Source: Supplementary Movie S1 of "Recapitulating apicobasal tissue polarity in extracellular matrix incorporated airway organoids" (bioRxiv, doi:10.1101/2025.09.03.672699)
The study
The authors mix about 1,000 human bronchial epithelial cells from healthy donors with microparticles of decellularized human airway matrix (dECM), let them aggregate, and differentiate them for three weeks. The organoids are designed to have the apical, cilia-bearing epithelial surface facing outward and the matrix inside. The authors examine cell types, motile cilia function and freezing.

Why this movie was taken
It belongs to a set (S1-3) for a label-free assay of ciliary function at the level of whole organoids. Mature organoids (day 21-28) sit in medium with HEPES in a flat-bottom 96-well plate, without hydrogel. No inhibitor is mentioned for this set; that S1-3 correspond to three dECM donors is likely but not stated. Single brightfield view; the dark round objects are taken to be the organoids. Coloured lines are computer-tracked paths of individual organoids; colours only tell organoids apart. Acquired at 5 frames per second; the printed clock runs from 00:01 to 05:00 (min:s), about 1 s per movie frame. The scale bar is unlabelled.

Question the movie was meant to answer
What, if any, movement do individual organoids show on a flat surface over five minutes?

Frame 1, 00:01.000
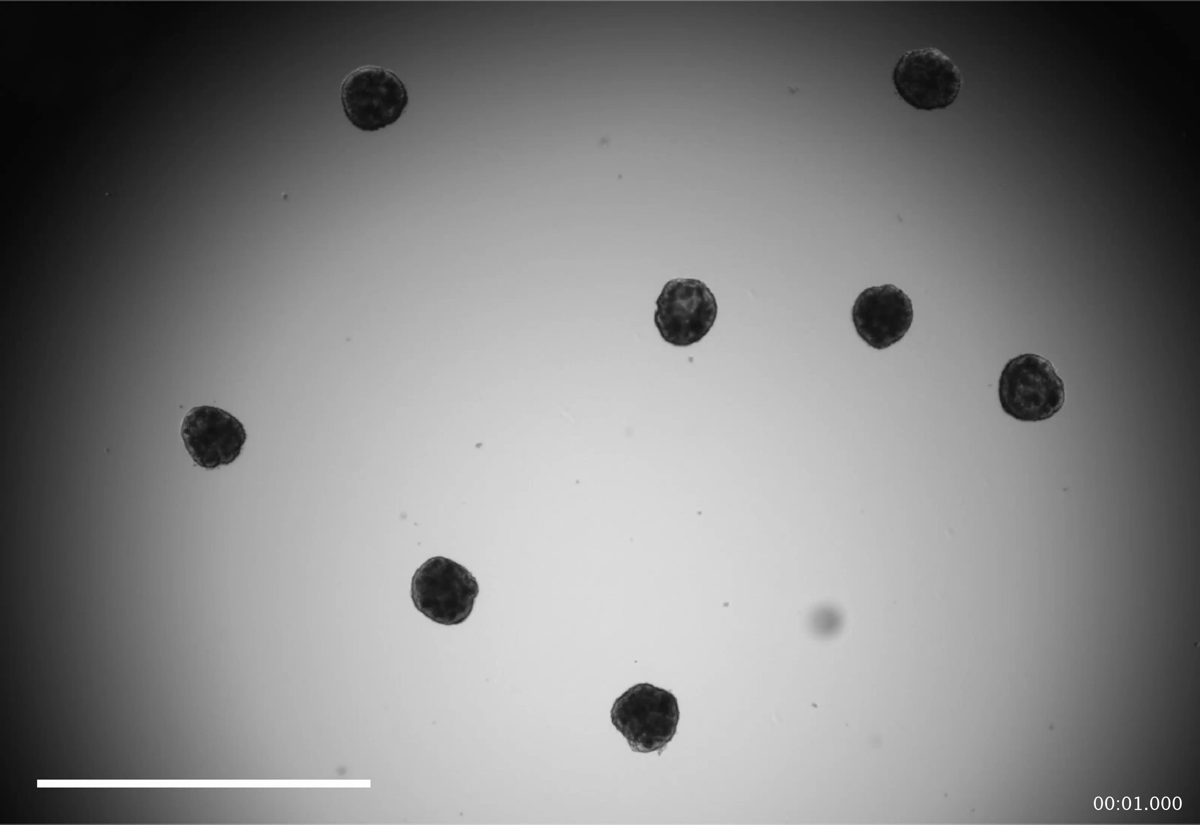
Eight human airway organoids rest separately in the well, each probably an epithelial shell around a core of cells and airway-matrix particles. A thin, paler rim surrounds each dark, mottled interior, which fits that design, although brightfield darkness reflects thickness and density and cannot separate matrix from packed cells.

In the airway, multiciliated cells beat their cilia with dynein motors that slide microtubule doublets using ATP; a fast effective stroke and a bent recovery stroke push fluid and mucus one way. With the apical surface facing outward, the same beating pushes on the surrounding medium, and the reaction acts on the organoid. Without hydrogel to hold it, an organoid could roll, spin or glide. Net travel should depend on how many cilia beat, how well their directions align and where the ciliated patches sit: opposing patches could cancel, and an off-balance arrangement could turn it in circles. Movement is therefore a whole-organoid readout of ciliary output, not of beat frequency alone.

At this starting point the organoids are compact and well spaced, with slightly lumpy outlines, so none is touching a neighbour. Cilia are not resolved, and no tracks have been drawn, so this single frame cannot show whether any organoid is moving. Passive drift would tend to carry neighbours together; cilia-driven paths should differ between individuals.

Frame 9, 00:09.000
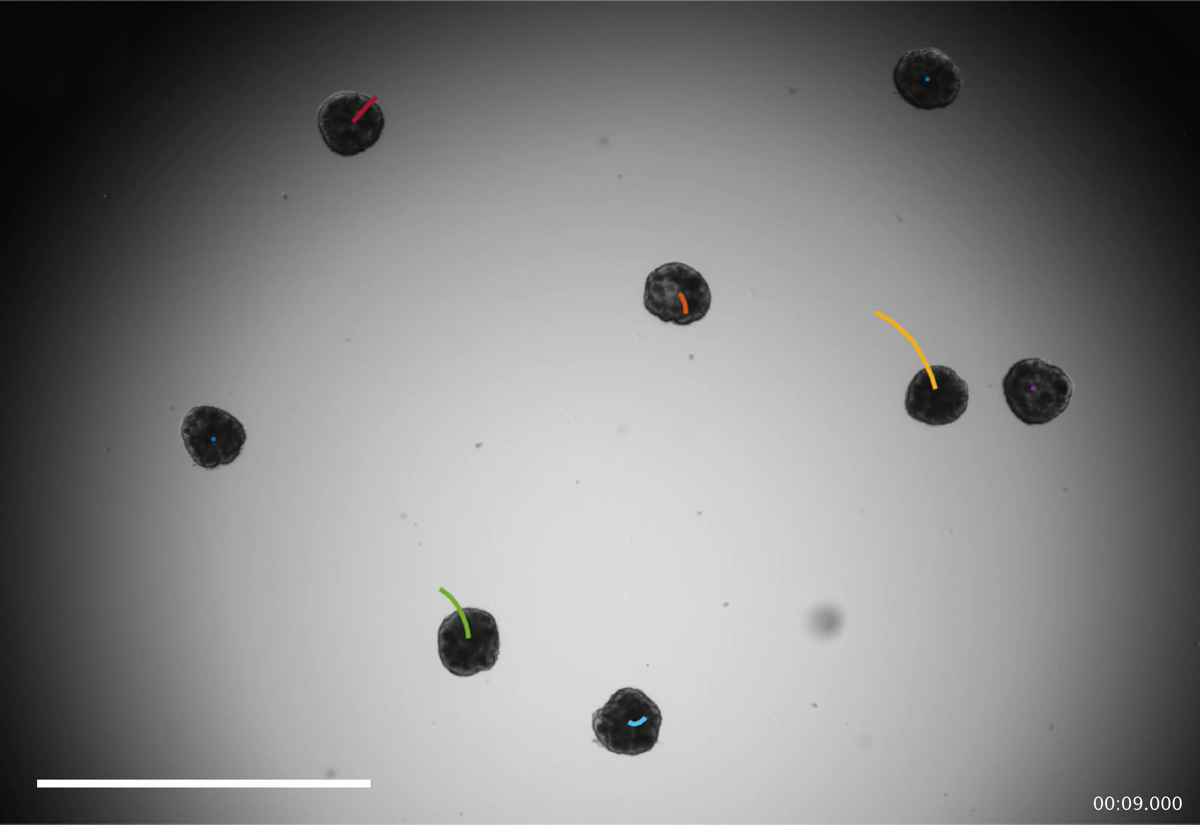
The organoids now show individual motility: five travel, each on its own course, one turns almost in place and two stay put. The fastest covers about one and a half of its own diameters in eight seconds; others manage roughly a diameter or less. Their different headings and speeds, while most specks on the well floor hold still, argue against a common drift and fit self-propulsion by outward-facing cilia, although the cilia remain unresolved.

Several paths bend, and the bodies turn too: a notch on one organoid and a tuft of attached material on another swing the same way as their tracks curve. That coupling suggests that the net ciliary thrust is fixed to the body and off-centre, so it pushes and turns the organoid together. The stationary pair may have few beating cilia, cancelling patches or adhesion to the plastic.

The fastest organoid has come within about half a diameter of its neighbour. That neighbour shifts only a tenth of a diameter but turns counterclockwise by about 33°, at an even rate from the first seconds, before the other came close. Its own cilia therefore probably supply torque with little net push, although flow from the approaching organoid could add to it.

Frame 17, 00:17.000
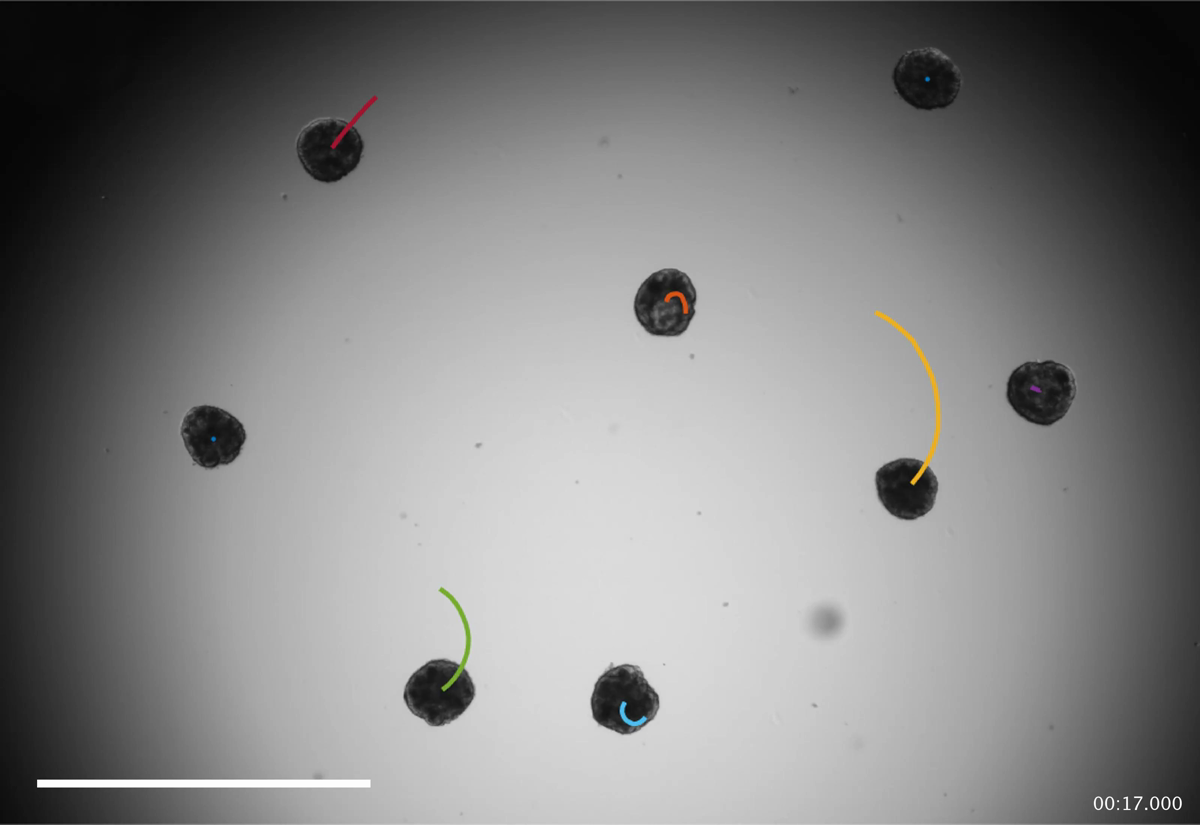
The moving organoids now settle into looping paths, each keeping its own curvature, as expected if the ciliary thrust is steady and fixed off-centre on the body. The fastest again covers about one and a half diameters in eight seconds, along an arc that would close into a circle some three to four diameters wide; the lower-left one curves more tightly, while the upper-left one glides slowly and almost straight.

Turning direction also differs: the central organoid bends counterclockwise, its pale patch rotating the same way, whereas the tuft-bearing one turns clockwise along with its track. Opposite handedness argues against a swirl in the well and points to each organoid's own arrangement of ciliated patches.

The fastest organoid curved away from its neighbour without touching it; its unchanged arc suggests no deflection. That neighbour barely travels but turns counterclockwise by roughly another 26°, only a little more slowly than before. Turning that outlasts the close pass points to its own cilia rather than borrowed flow. The stationary pair neither travels nor turns, so adhesion or balanced or absent ciliary forces remain open.

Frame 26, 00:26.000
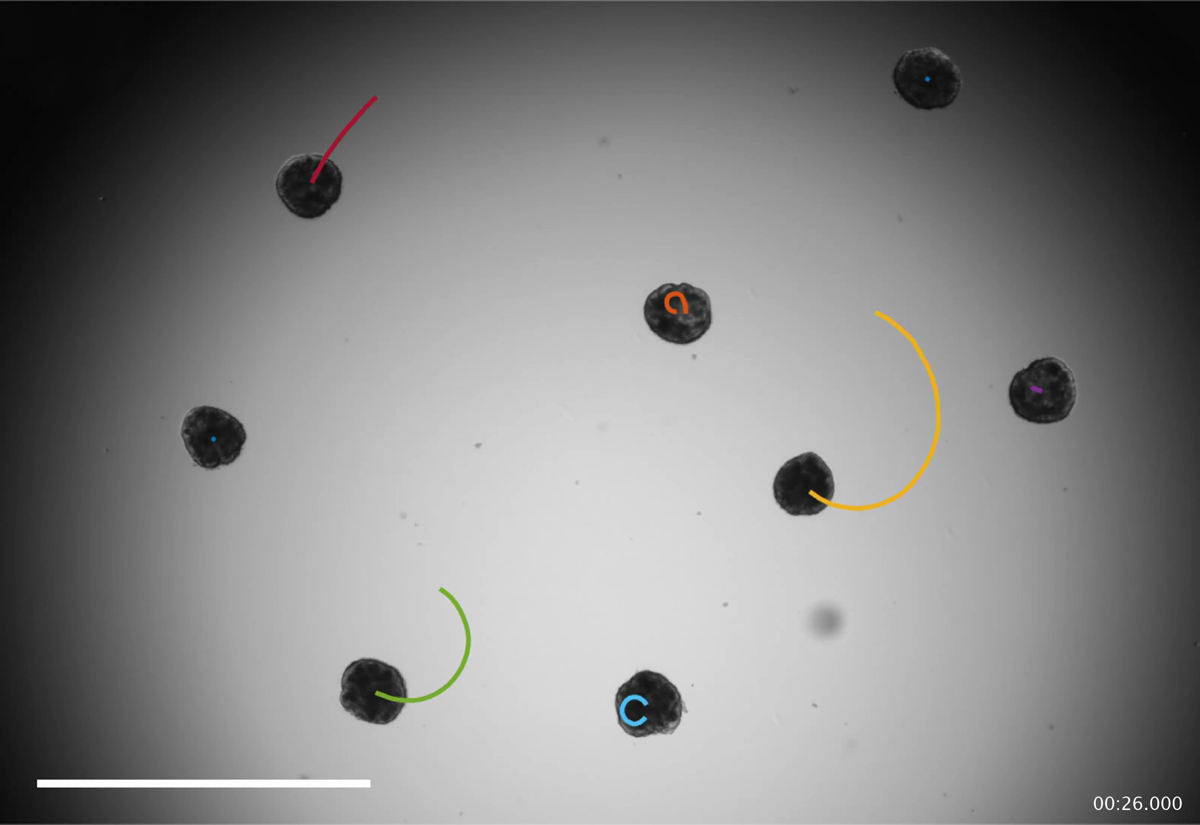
The moving organoids hold their courses, so their net ciliary forces look constant over nearly half a minute, hundreds of beats at rates known for human airway cilia. The fastest organoid has now traced about half a circle, some three diameters wide, at unchanged speed, and a corner of its body swings clockwise with its heading, strengthening the case for body-fixed thrust.

Push and torque seem to vary separately. The lower-left organoid has also turned about half a circle, but travels more slowly, so its loop is tighter. The tuft-bearing and central organoids mostly spin, in opposite directions, their loops under half a diameter wide. In these two, ciliary forces probably cancel as push while adding up as torque. The upper-left organoid shows the reverse, gliding with little turning.

The near-still organoid keeps rotating counterclockwise, its notch shifting, although the fastest one has moved well away; this favours weak beating of its own over disturbed flow. The stationary pair is unchanged.

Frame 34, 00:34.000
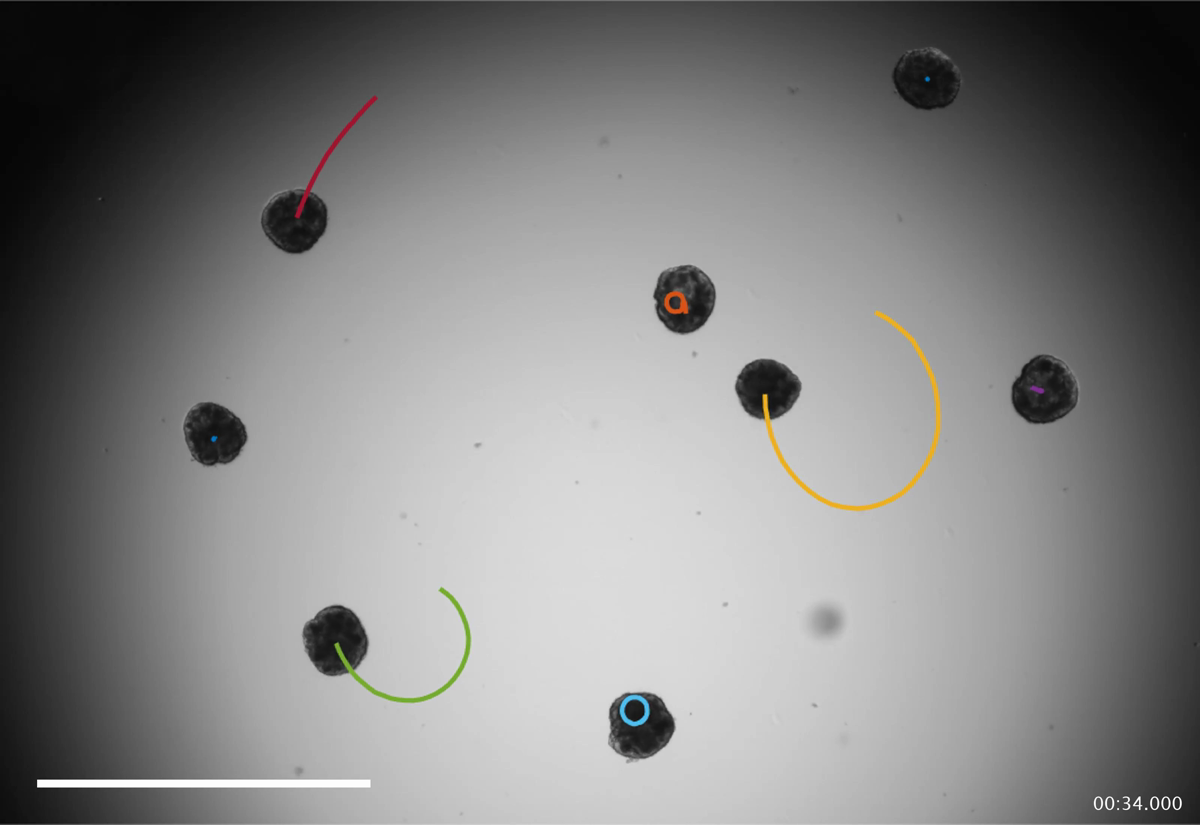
The two spinners complete a loop, showing that their net ciliary force turns with the body. The tuft-bearing organoid closes its circle about half a minute into the movie. Over this interval it travels roughly another quarter-circle, and its tuft swings a similar angle clockwise. That match of one body turn per orbit is what body-fixed thrust predicts. The central organoid also closes its small loop as its notch turns counterclockwise, though with a slight offset from its starting point, so its orbit is drifting a little.

The fastest organoid keeps its speed and turning rate and is now about two-thirds of the way round. Its arc brings it within about one diameter of the central organoid, whose spin shows no obvious disturbance. The lower-left organoid's arc is opening slightly, so its balance of push and torque may not be perfectly constant. The upper-left glider bends gently counterclockwise, so it carries a weak torque too.

Of the two resting organoids, the upper-right one stays fixed, but the left one slips clockwise by some 8° and shifts a few hundredths of a diameter, with the glider still more than two diameters away. So it is not inert: weak beating against partial adhesion is likely, although distant flow is possible.

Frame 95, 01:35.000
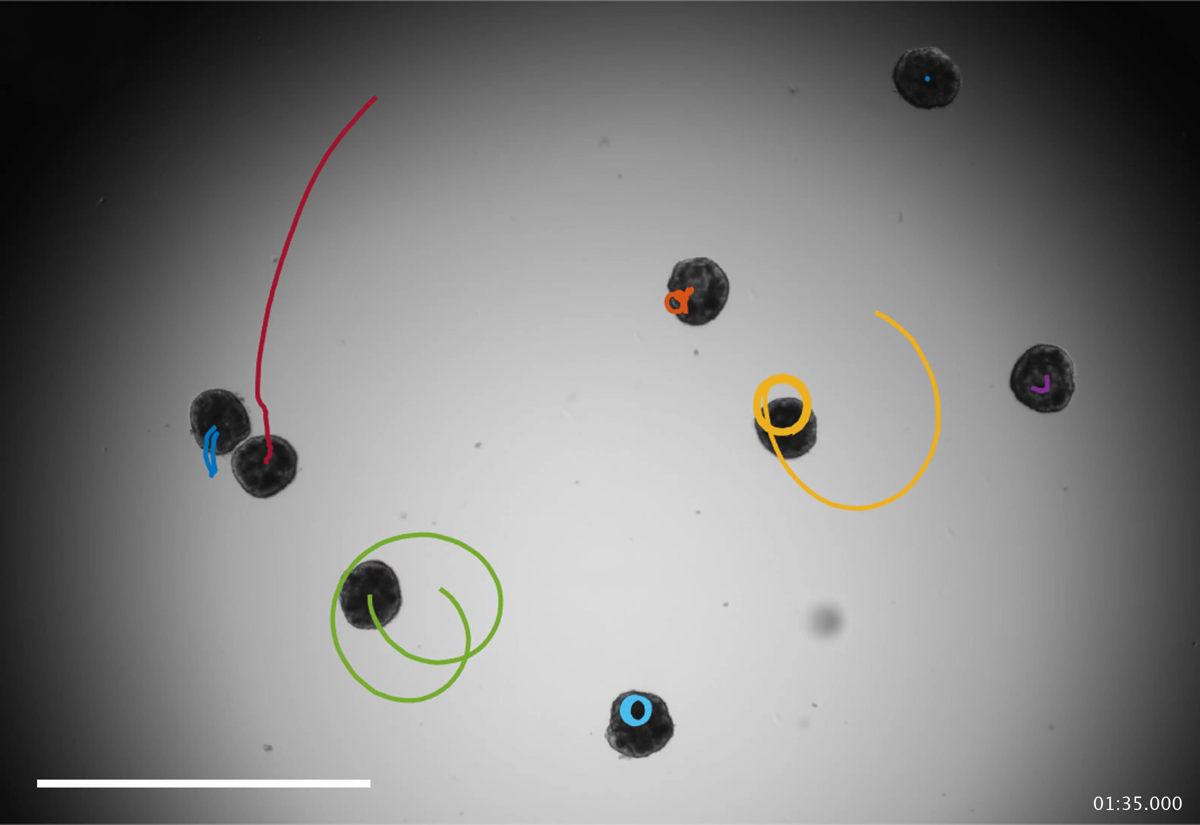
Contact now alters behaviour, but the left resting organoid stirs before it is touched. From about 00:57, while the upper-left glider is still over half a diameter away, it turns counterclockwise and slides ahead, so flow from the glider or its own beating must start it, not pushing. Contact follows near 01:11: the glider's path kinks and slows, and the neighbour moves on, about half a diameter in all. From about 01:24 it swings back past its start, while both bodies and the line joining them turn clockwise together by roughly 60°. The reversal is therefore the turning of one joined body, probably bonded by mucus or cells.

The fastest organoid switches within about two seconds, just after 00:34, without touching a neighbour. Its speed falls by some 40%, its turning rises from about 8° to 21° per second, and it retraces one ring about 0.7 diameter wide every 17 seconds. The ring's centre does not shift, which suggests that a mucus strand or adhesion has snagged it to the floor, so thrust becomes pivoting. A tilt bringing other cilia near the floor remains possible.

The tuft-bearing organoid keeps its roughly half-minute orbit, the lower-left one loops with a shifting centre, the near-still one goes on turning in place, and the upper-right one stays still.

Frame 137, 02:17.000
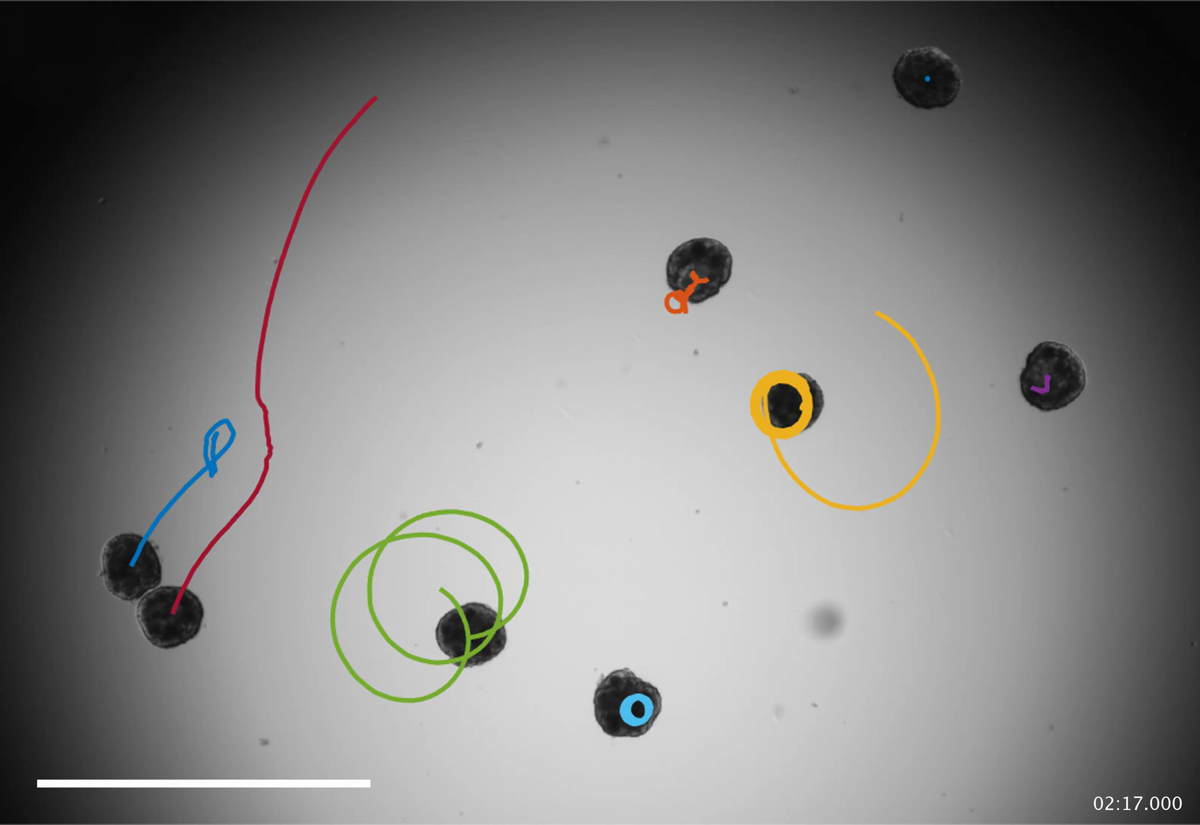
The glider and the formerly resting organoid now travel as a joined pair, covering nearly three organoid diameters in 42 seconds. The partner first swings round behind the glider, then trails it, so forward pushing cannot explain its motion. Both bodies turn through the same angle as the line joining them, clockwise at first and counterclockwise from about 01:50, so neither rolls against the other. That favours a mucus or cell bridge over attraction by ciliary flow, although no link is resolved. The pair's speed climbs almost to the glider's solo speed, although a passive load should slow it, which hints that the partner also contributes cilia-driven push.

The fastest organoid retraces its ring less than twice more, slows from about 02:02 and stops by about 02:10. As it stops it turns back by some 8°, as if an elastic strand relaxed. A tether or adhesion that finally holds it is therefore likelier than every cilium stopping.

The tuft-bearing organoid repeats its orbit, and the lower-left organoid's loop keeps shifting. The central organoid still spins counterclockwise about twice a minute, but each small loop lies about a fifth of a diameter beyond the last, so the track does not close. The upper-right one remains still.

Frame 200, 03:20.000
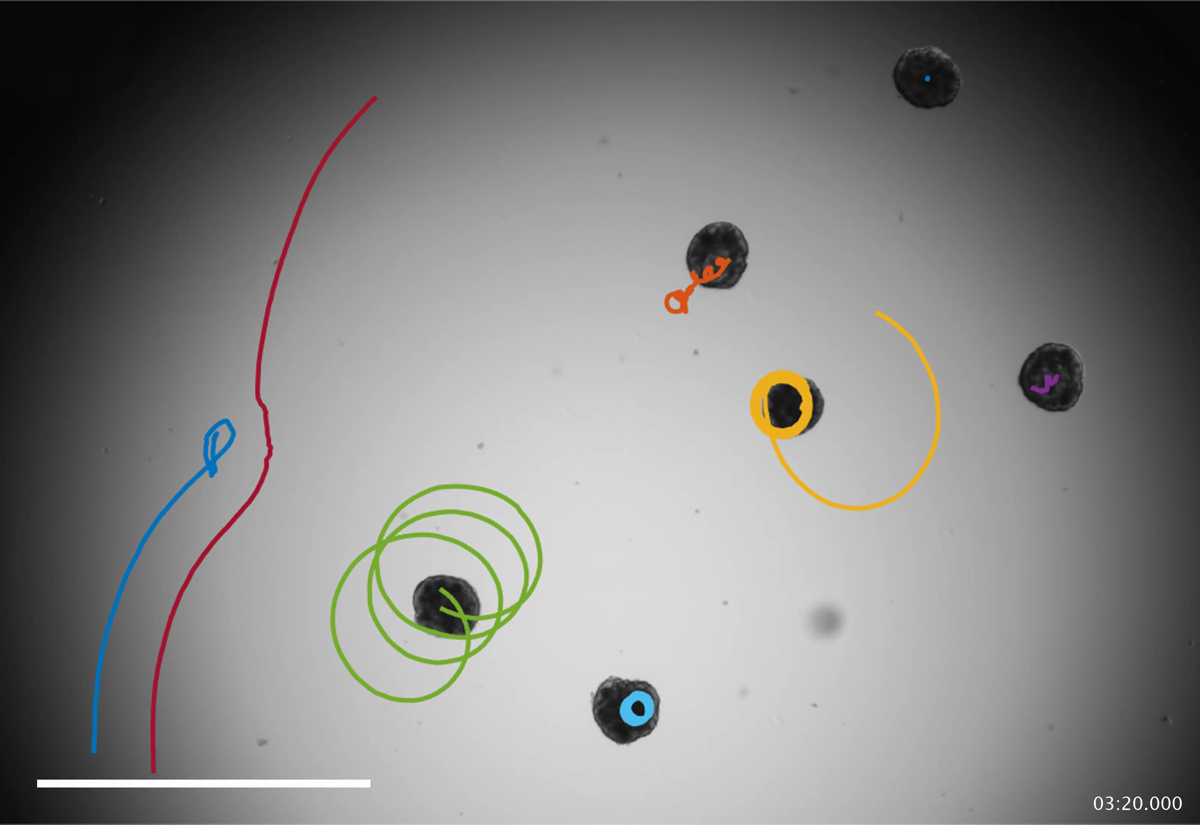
The joined pair keeps behaving as one body, swimming almost abreast and still in contact until it leaves the field by about 03:15; its paths end a little earlier because tracking was lost, not because it stopped. Heading, pair axis and both bodies turn counterclockwise together by roughly 25-30°, which favours a bridge of mucus or cells, though hydrodynamic attraction remains possible.

The formerly fastest organoid stays stalled throughout, at one side of its ring, and its body does not turn either. Adhesion or a mucus tether is likelier than every cilium stopping, but cancelling forces could also hold it.

The lower-left organoid completes another clockwise loop in about a minute, its centre shifting about half a diameter. The central organoid makes counterclockwise scallops and drifts the same way, still turning once per half-minute. Constant body-fixed thrust alone would close circles, so local flow or an uneven or tilted floor may bias both, or each body may wobble as it turns. A uniform current is unlikely, as the tuft-bearing organoid's orbit hardly shifts, still one body turn per circuit.

